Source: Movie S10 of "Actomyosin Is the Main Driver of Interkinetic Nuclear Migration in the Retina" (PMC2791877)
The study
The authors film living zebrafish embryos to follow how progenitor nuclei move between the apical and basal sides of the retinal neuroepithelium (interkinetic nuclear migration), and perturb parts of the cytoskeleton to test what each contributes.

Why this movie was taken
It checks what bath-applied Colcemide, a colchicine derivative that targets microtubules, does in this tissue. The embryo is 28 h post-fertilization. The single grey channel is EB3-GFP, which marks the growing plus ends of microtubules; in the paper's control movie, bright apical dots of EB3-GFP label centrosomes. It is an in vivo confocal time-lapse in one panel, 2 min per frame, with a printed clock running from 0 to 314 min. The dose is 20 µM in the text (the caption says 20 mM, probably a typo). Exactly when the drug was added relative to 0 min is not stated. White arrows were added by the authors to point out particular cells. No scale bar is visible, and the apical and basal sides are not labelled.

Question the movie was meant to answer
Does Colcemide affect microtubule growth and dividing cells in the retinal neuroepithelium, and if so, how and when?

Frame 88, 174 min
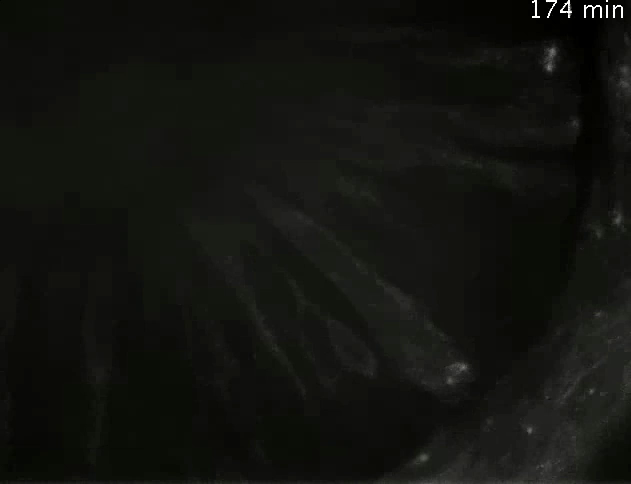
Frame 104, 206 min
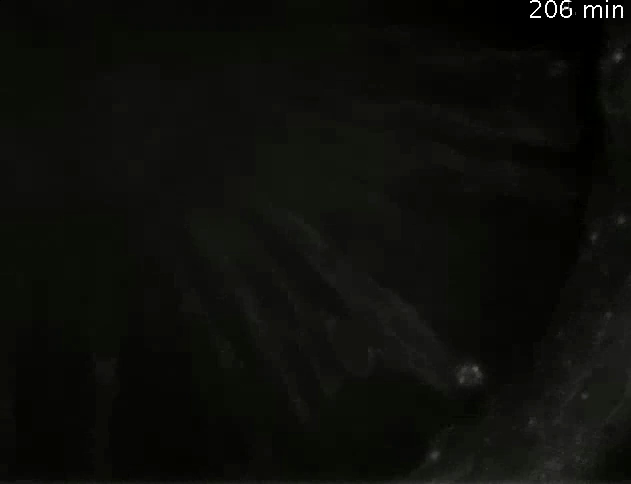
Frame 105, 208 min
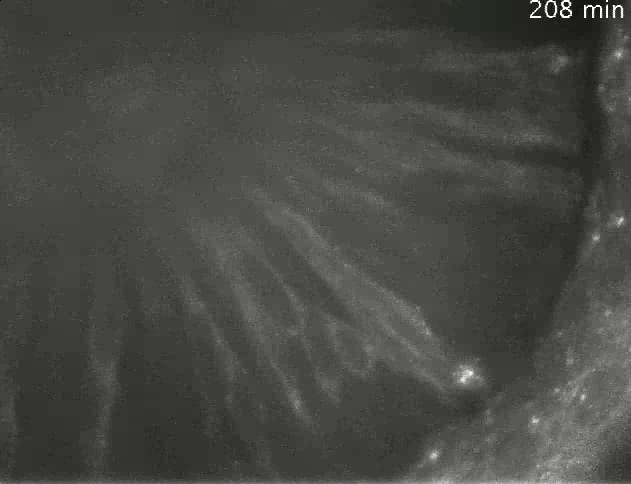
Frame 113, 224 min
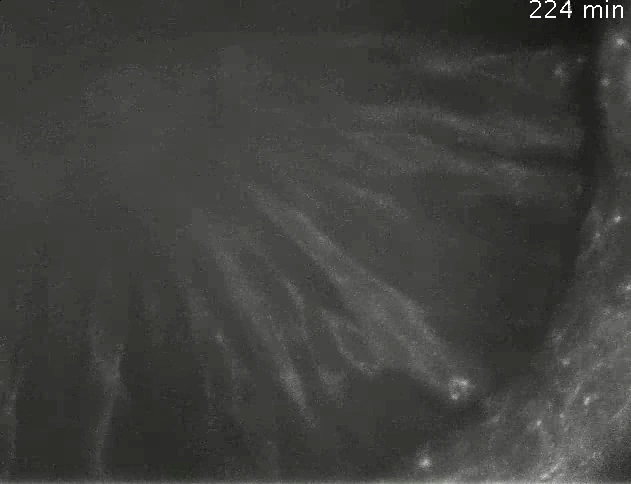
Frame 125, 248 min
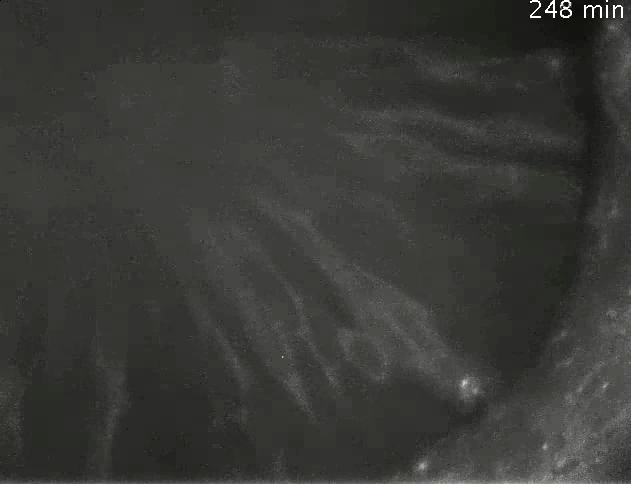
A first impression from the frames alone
Ordered spindle failure in one cell: short stable two-pole form, ring around a dark centre, then a single focus. Seen: EB3 forms a bar at 152 min, two poles at a short, nearly constant spacing until about 188 min, a ring with brighter spots until about 246 min, and one focus by about 280 min. The ring recurs across many frames. Established: unattached kinetochores can hold the checkpoint, and poles need microtubules to stay apart. Inference: microtubules may first be needed to lengthen the spindle, later only to hold poles apart. The ring could be EB3 on short remnants or kinetochore-nucleated microtubules around chromosomes. Slippage with a bright interphase centrosome is an alternative for the last stage.

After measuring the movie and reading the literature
Drug-weakened spindle slowly collapses inside one retinal cell
In one fish-eye cell entering division as a microtubule-blocking drug takes hold, the two poles of its division machinery form a short spindle, close in on each other over about an hour and a half, and end as one bright spot without any division being seen.

What cannot be tested comes first. With one EB3 channel and no depth information, neither the chromosomes nor the centrioles of this cell can be read, so cause and final cell-cycle state are inferred.

The cell marked by the authors' later arrows enters mitosis at about 142 min, as microtubule growth in the tissue is fading. Two bright EB3 foci, presumably centrosomes, move apart around the nucleus as in cells that entered mitosis earlier, then draw together into a bar and a small spindle.

The first reader's sequence is visible, but its first stage is wrongly described. Pole spacing is about 17 px at 152-160 min, widens to 24 px at 176-190, then declines through 18, 15, 13 and 9 px to one focus in 18 of 18 measured frames at 278-312 min. The outer radius shrinks from 15 to about 5 px. This looks like one gradual collapse more than three ordered states.

Dimming frames and adding noise does not reproduce the shrinkage, and the trend holds on each side of the gain jump, although one step coincides with that jump. Rotation in depth is not excluded; it explains a 90-min fall in both spacing and radius less well, but could explain the earlier widening.

One dividing cell gives the scale: 36-39 px between poles before anaphase, 54-70 px during it. The failing spindle thus reaches about two thirds of that. Hollow EB3 forms also occur in 2 of 2 earlier mitoses measured, so the ring is most simply a shrinking spindle around chromosomes.

The count is small and mixed. The full course is seen in 1 of 2 late cells. The second goes from 27 to 9 px in 12 min, but its patchy mass later shows spots 12-15.5 px apart and no final focus. No other opened movie combines drug and EB3.

The paper already reports the core: its caption calls this a cell trying and failing to form a spindle from 160 min and stuck in metaphase, and Fig 5A shows it at 194 and 314 min. Its text attributes arrest to no spindle forming; here a small one forms and then shrinks.

Colchicine is known to make bipolar spindles arrest and sometimes collapse in HeLa cells, and collapse follows PLK1 or ATAT1 loss. What remains new is a time course in one cell of a living retina. The proposed switch in what microtubules do is untested, and mitotic slippage at the end is not excluded.

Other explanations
1) Mitotic slippage, with the last focus an interphase centrosome pair: about 25%. For: apical position, compact dot. Against: no abrupt change in the decline; a diffuse halo remains at 290-302 min. Not excluded without DNA.
2) Spindle turning into the optical axis: about 15% as the main cause. For: foci rotate, spacing fluctuates, spacing widens before it falls, and cell B widens again. Against: the 90-min trend in A, outer radius shrinking as well, and 18 of 18 single-focus frames. Not excluded without depth.
3) Dying cell: about 10%. No fragmentation seen; not testable without DNA.
4) Bleaching, gain or noise as the whole cause: under 5%. The dimming test is negative and trends hold on each side of the gain jump, though the jump may contribute to one step.
5) Ring specific to drug-treated cells: rejected, as hollow EB3 forms occur in 2 of 2 earlier mitoses measured.
6) Kinetochore-nucleated microtubules forming the ring: possible, not distinguishable here from spindle remnants.

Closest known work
Nearest opened: PMC8655040 (passages). HeLa with colchicine: spindles stay bipolar and arrest, and at 300 nM 5 of 20 lose microtubules extensively and collapse. Same drug family and outcome. Differs: cultured human cells, tubulin marker, drug added at metaphase. Left as new: only a time course of pole spacing in one cell entering mitosis in living retina.
PMC2791877 (opened; source): same cell, reported as failing and stuck in metaphase, without a time course.
PMC8394630 (passages opened): ATAT1 loss or PLK1 inhibition gives monopolar spindles by collapse after initial separation. Same sequence, different cause.
PMC6543929 (abstract opening only): zebrafish tubgcp3 mutant retinal progenitors arrest in M phase with monopolar spindles. Same tissue, genetic cause.
PMC3814721 (keyword search without matches; abstract opening): zebrafish retinal microcephaly-gene knockdown with metaphase progression defects; different cause.

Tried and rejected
'Nearly constant' first stage: rejected, spacing goes 17 to 24 px and then falls. Fading as the cause: rejected. Drug-specific ring: rejected by 2 of 2 earlier mitoses measured. Radius of gyration as a size measure: dropped as background-dominated. Monotonic collapse in cell B: not supported, spacing returns to 12-15.5 px. S3 as EB3 mitosis control: no mitosis seen in sampled frames. S4: no usable pole spacing. S11: one bright histone doughnut with dark centre, but it drifts fast far from the marked nuclei and is of unclear identity, so not used. S12: a nucleus rounds up late, which does not decide where EB3 lies relative to DNA. Peak pairing failed for the upper right cell at 108-158 min, so its outcome is open.

